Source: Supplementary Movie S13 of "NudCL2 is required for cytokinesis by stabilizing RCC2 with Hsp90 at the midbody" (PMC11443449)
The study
The authors study the co-chaperone NudCL2, the chaperone Hsp90 and the protein RCC2 in cultured mammalian cells, and test what they do in cell division, using knockout, siRNA, inhibitors, rapid protein degradation and live imaging.

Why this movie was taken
It belongs to a pair (S12 and S13) comparing mock and auxin-treated cells. The cells are RCC2-knockout HEK-293 cells expressing OsTIR1 and RCC2 fused to a mini-AID degron, so that adding auxin triggers degradation of RCC2-mAID. They were synchronised by thymidine-nocodazole block and released for 30 min to reach anaphase before treatment. The file has no descriptive caption; from the file order and text this is most likely the auxin-treated member. Single panel: grey is differential interference contrast (DIC), blue is Hoechst 33342 (DNA). The printed clock is hours:min after auxin and Hoechst addition, from 00:15 to 03:05, with frames 5 min apart. No scale bar is visible in the frames supplied.

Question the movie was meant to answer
How do cells already in anaphase proceed through the rest of division when RCC2 is rapidly degraded?

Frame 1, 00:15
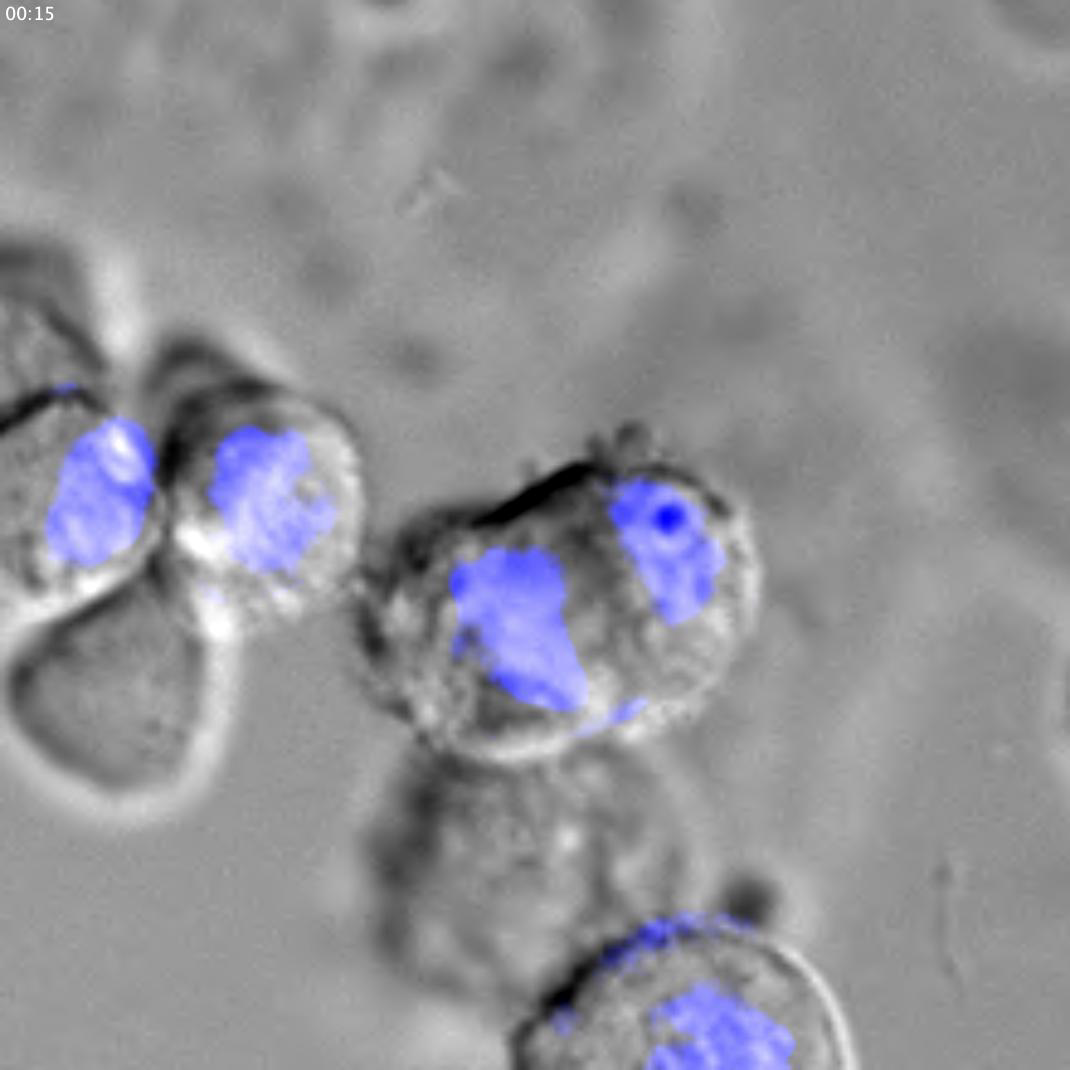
The central HEK-293 cell is in late anaphase: its sister chromatids have separated into two compact Hoechst-stained masses facing each other across a chromosome-free zone. The cell has elongated, and its cortex dips shallowly over that zone on one side, consistent with early furrowing, but a single cytoplasm still appears to join the two halves.

Normally, antiparallel microtubules bundle between the separating chromosomes into a central spindle. Together with the chromosomal passenger complex and centralspindlin, this midzone activates RhoA at the equator, and an actomyosin ring pinches the cell down to a midbody, which abscission later cuts. In other work RCC2 (also called TD-60) moves from centromeres to the midzone at anaphase and has been linked to passenger complex function and small-GTPase signalling.

Here OsTIR1 and auxin should send RCC2-mAID to the proteasome after chromosome separation has begun, so that any defect can be assigned to mitotic exit rather than to earlier RCC2 functions. RCC2 itself is not imaged, so how much remains at 15 min is unknown. Small blebs at one daughter's cortex are common in late anaphase. A thin Hoechst streak at the equatorial edge could be stray chromatin, but a neighbour carries similar surface staining, so dye-binding debris is equally likely.

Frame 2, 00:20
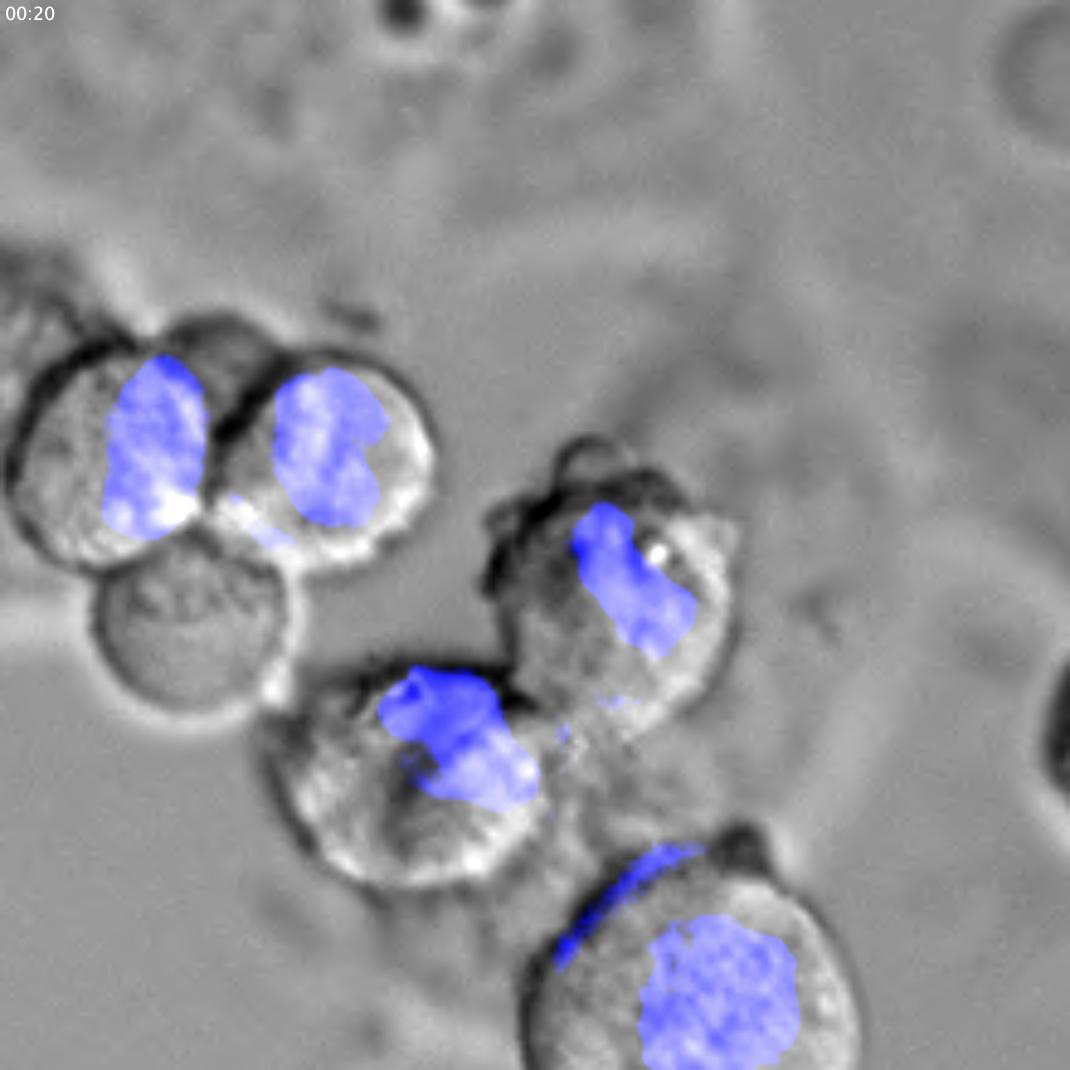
The central cell has gone from a shallow dent to a deep cleavage furrow within 5 min, so its contractile ring is evidently assembling and constricting. Two rounded daughters now meet at a narrow waist, and their chromatin masses lie farther apart. The furrow is clear on one flank, but an underlying cell obscures the other, so I cannot tell whether the ring has closed or a cytoplasmic bridge remains.

One daughter's cortex has thrown out larger blebs. In other dividing cells, ring contraction raises cytoplasmic pressure and polar blebs vent it, which probably applies here.

Both chromatin masses remain compact, so nuclei have not visibly re-expanded. The equatorial Hoechst streak is reduced to specks near the waist, with no continuous chromatin bridge visible.

Ingression therefore proceeds 20 min after auxin. Either enough RCC2 remains, equatorial RhoA was already active before RCC2 fell, or RCC2 is dispensable for this step; its later role in stabilising the bridge or abscission is still untested.

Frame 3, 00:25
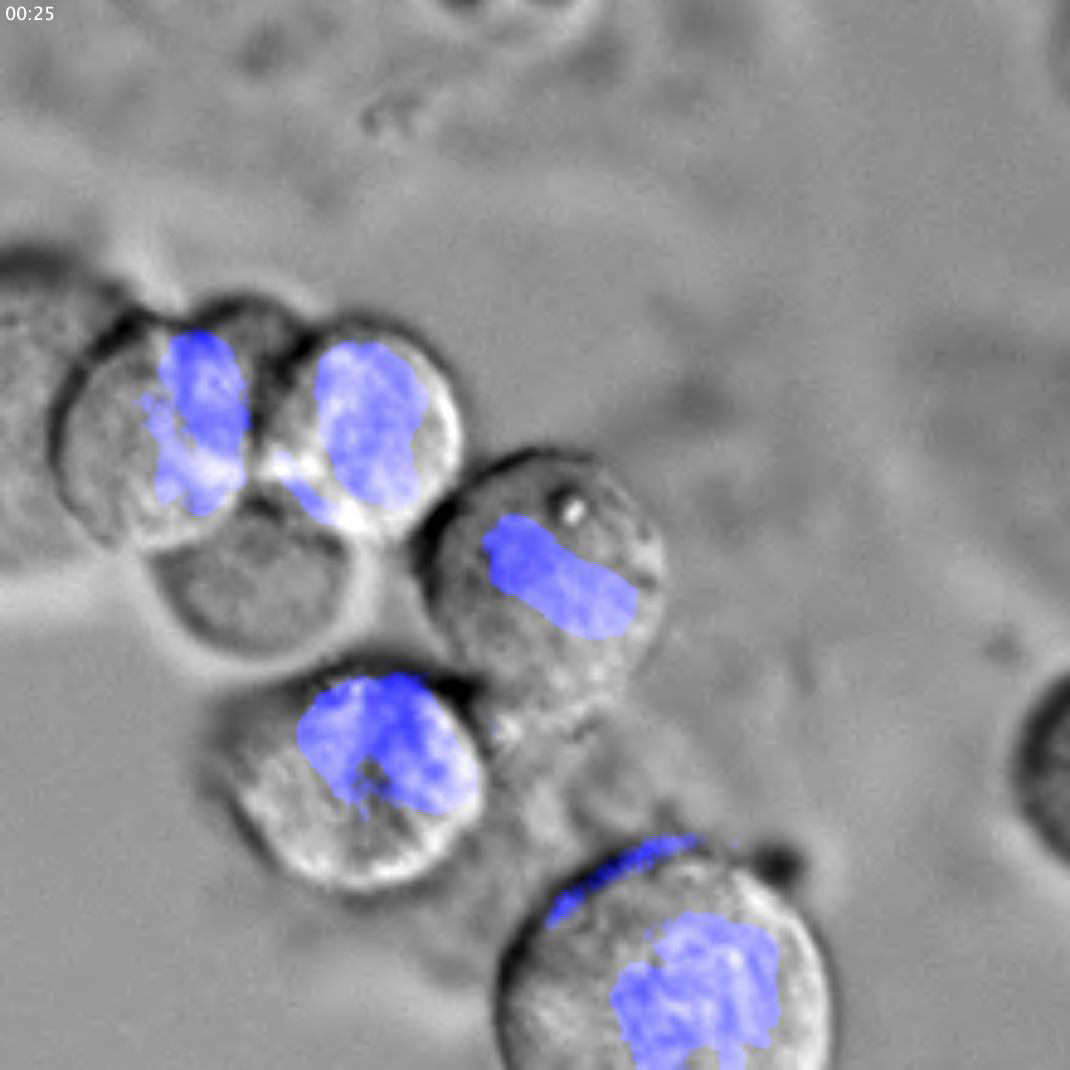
The dividing cell appears to be leaving its most contractile phase: the daughter that was blebbing now has a smooth, round cortex. Blebs form where membrane lifts off the actin cortex, and in other cells they retract within a minute or two as actin and myosin reassemble beneath them. Their absence after 5 min therefore means new ones have stopped forming, probably because furrow-driven pressure has eased and membrane-cortex attachment has recovered.

The two chromatin masses stay about as far apart as before, so anaphase separation has largely finished. Both remain compact; the lower mass now looks like a notched disc, probably a tilted view of the telophase chromosome plate rather than a decondensing nucleus.

The daughters shifted together toward the neighbouring pair, as expected if a bridge still joins them, though adhesion would do the same. Granular material hides the waist. The Hoechst specks there have gone, which weakens the stray-chromatin reading. No furrow regression is visible 25 min after auxin, while abscission remains untested.

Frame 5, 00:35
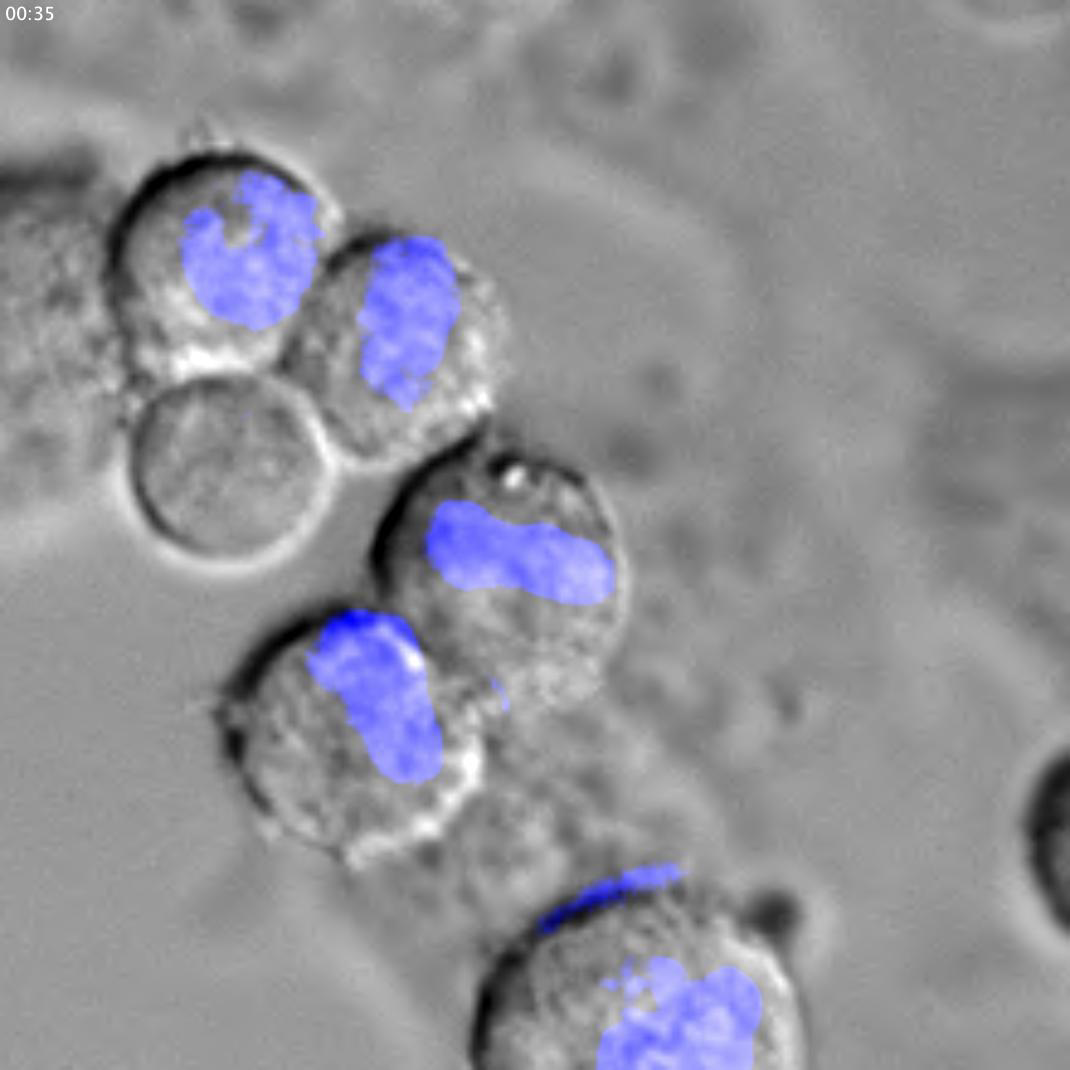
The two daughters have drawn together instead of pulling apart. At 00:25 a cleft separated much of their facing sides; within 5 min they were pressed together, and the chromatin masses moved slightly closer and stayed there. Adhesion and relaxing cortical tension after ring contraction probably explain this, but partial furrow regression could look similar. A notch persists on one flank and both bodies stay round, which argues against full regression. The waist's interior is unresolved.

The daughters are also turning relative to each other: the chromatin plates, now both bars, lie at a marked angle. The lower disc became a bar, supporting the tilted-plate reading. In other cells, daughters often reorient about the bridge in telophase.

Both masses remain compact, with no clear nuclear expansion. A Hoechst speck has reappeared beside the waist, so its absence at 00:25 was weak evidence against stray chromatin; debris remains possible.

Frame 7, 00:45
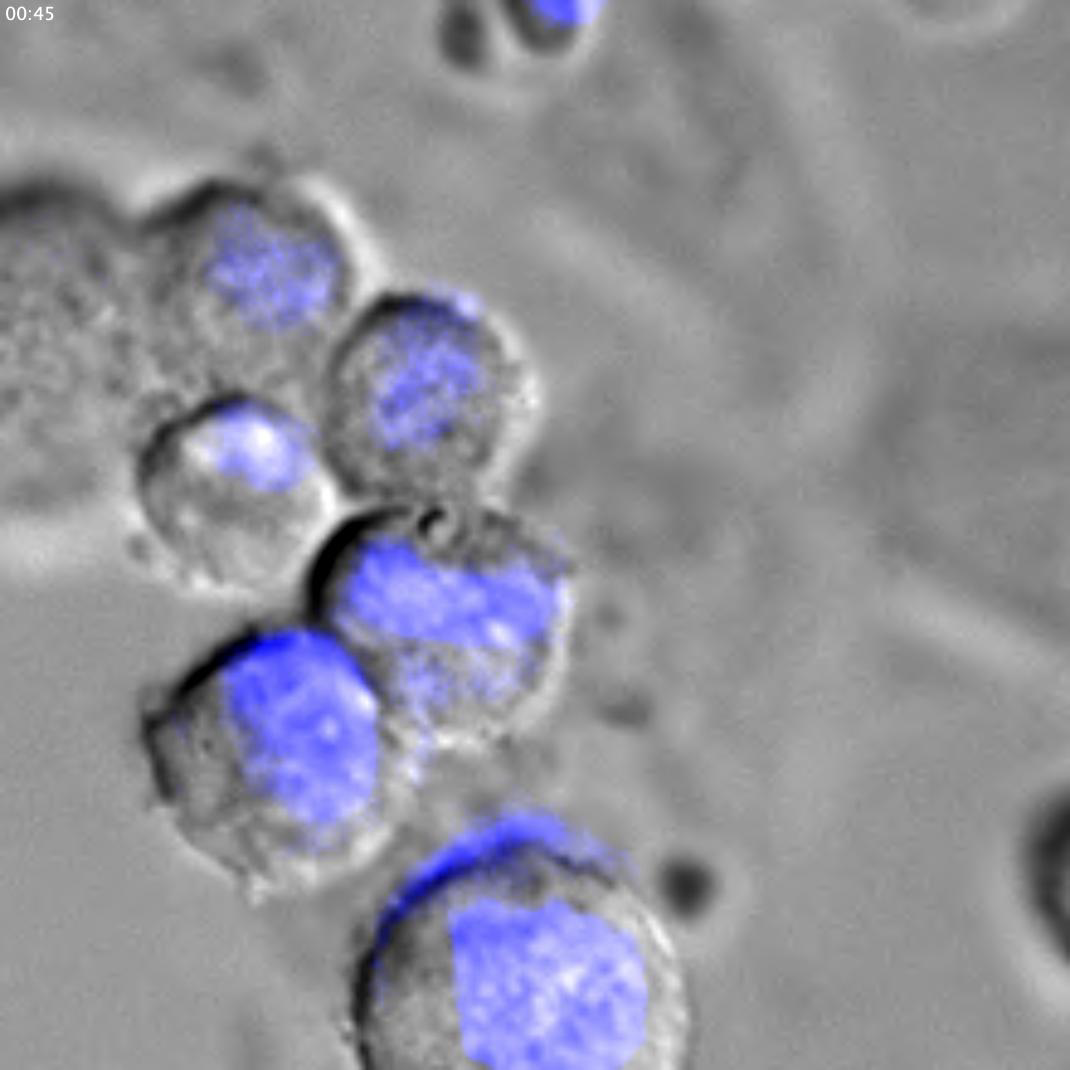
The daughters may be starting to rebuild interphase nuclei. The lower daughter's chromatin was still a bar at 00:40, but by 00:45 it is a broad oval, which fits chromosomes decondensing and a nucleus swelling as Cdk1 substrates are dephosphorylated and a new envelope resumes import. The upper daughter's mass keeps its bar shape but has grown in the same proportion; each covers about 40% more area than at 00:40, as expected if sisters decondense together. I hold this loosely: Hoechst signal also spread over the streak on the large neighbour and appeared in a previously unstained cell, so dye uptake, focus or display threshold must explain part of it. The nearby pair's signal nearly vanished at 00:40 and returned, so it cannot be read as decondensation either.

The boundary between the daughters stays sharp and the flank notch persists, further weakening furrow regression. The lower daughter's outer edge is straighter and cornered in this one frame, perhaps where substrate attachments tug on the cortex; that alone does not show respreading. Hoechst-positive material beside the waist could be debris or stray chromatin. Whether a bridge remains is unresolved 45 min after auxin.

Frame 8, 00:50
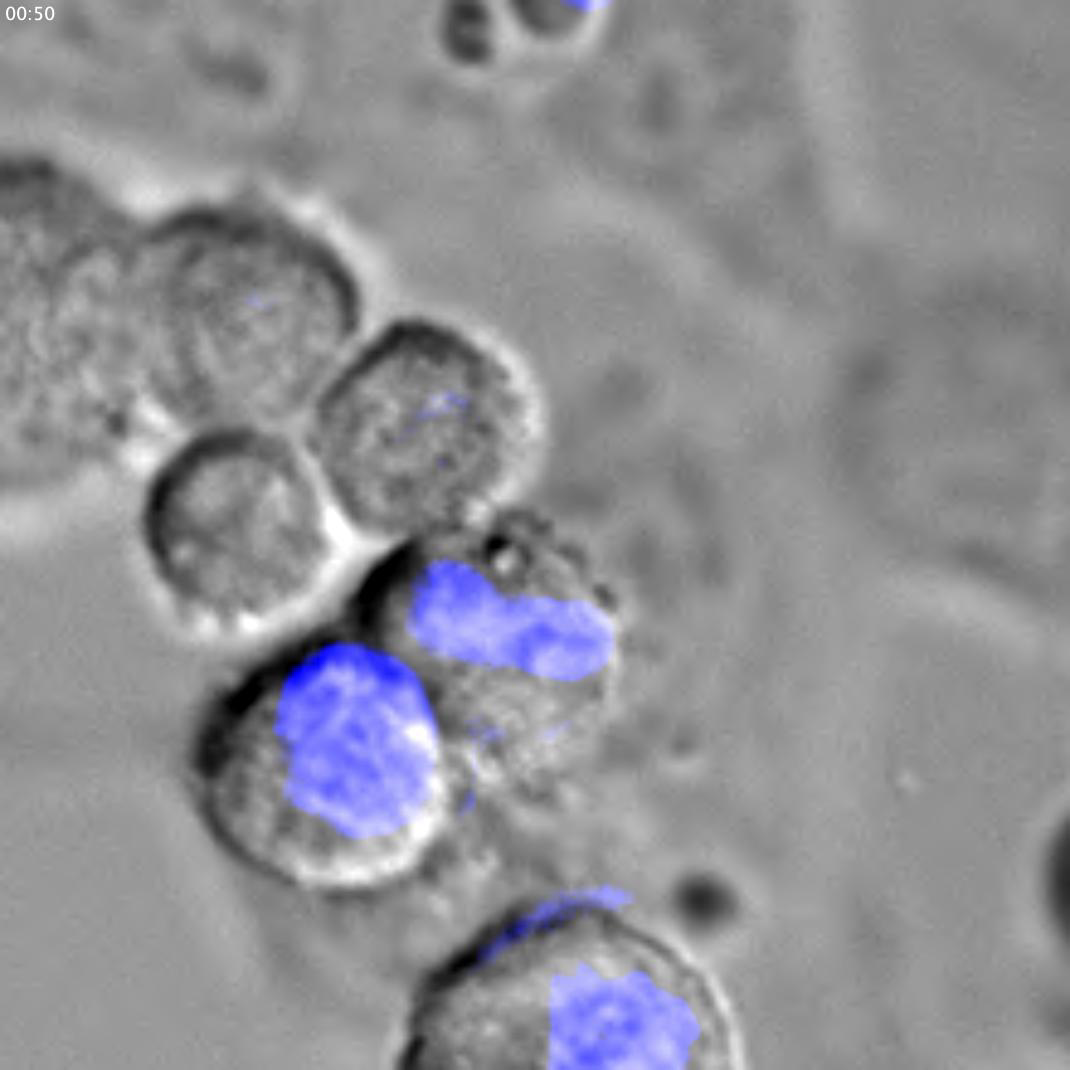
Both chromatin masses now look genuinely larger rather than spread by display. Hoechst nearly vanished from the three small neighbours, yet the lower daughter's broad oval kept its size and uneven outline, about 45% larger in area than at 00:40. The upper daughter's chromatin is still a two-lobed bar, but it also stays about a third larger, although the haze beside it has faded to specks. That fits two telophase nuclei decondensing together, as sisters normally do; a plate turned face-on would look similar in the lower cell, and tilt probably explains why their shapes differ.

The lower daughter is smoothly round, so it has not begun to respread and its cortex probably stays tense. The upper daughter's outer margin is now irregular with small bumps, possibly early ruffling or blebbing, though a focus shift contributes.

The boundary and flank notch persist, so the furrow holds 50 min after auxin. Specks remain near the waist, but no chromatin visibly links the two masses; abscission is unresolved.

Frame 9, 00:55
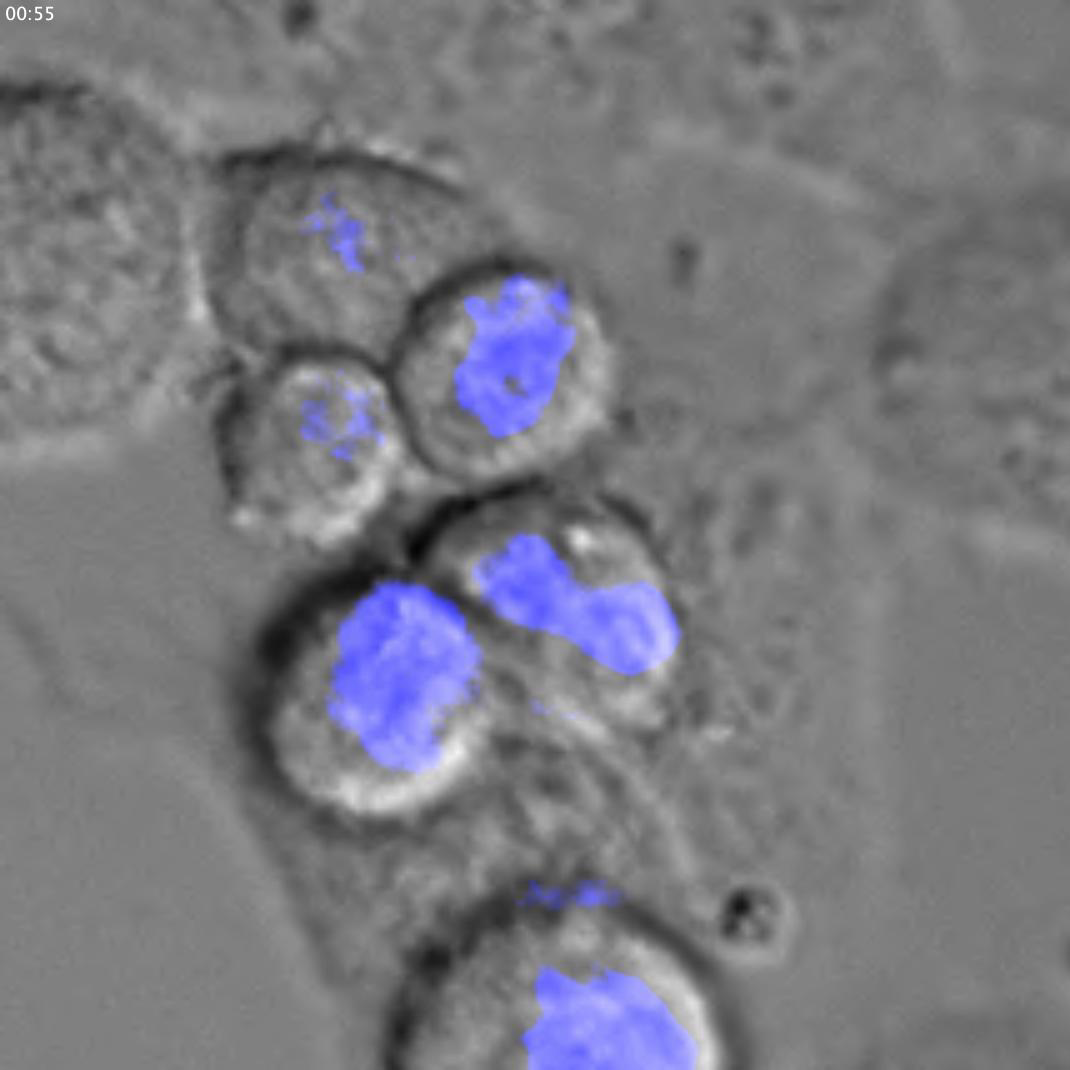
The daughters remain two separate cells 55 min after auxin: a sharp boundary still divides them, so the furrow is holding. The focal plane has dropped toward the substrate, bringing flat underlying cells into view, so changes in surface detail since 00:50 are hard to read. That is probably why the upper daughter's margin looks smooth and its bumps have gone. The pale line running away from the waist is probably the edge of one of those underlying cells.

The upper daughter's chromatin keeps two lobes, with a notch facing away from its sister. Telophase chromosome masses often curve around the spindle pole, so this may be a nucleus reforming in a bent shape, though the pole is not labelled. The lower daughter's broad oval also persists, but neither mass grew further. The neighbours' Hoechst has partly returned, so intensity cannot report decondensation.

In the neighbouring group, one cell has flattened into a broad polygon. Its chromatin plate faced that of an adjoining round cell at 00:20, so the two are probably daughters of another division that was already cleaved when filming began, and one is respreading while the central daughters stay round. Only faint Hoechst specks remain near the central waist, no chromatin links the masses, and abscission remains unresolved.

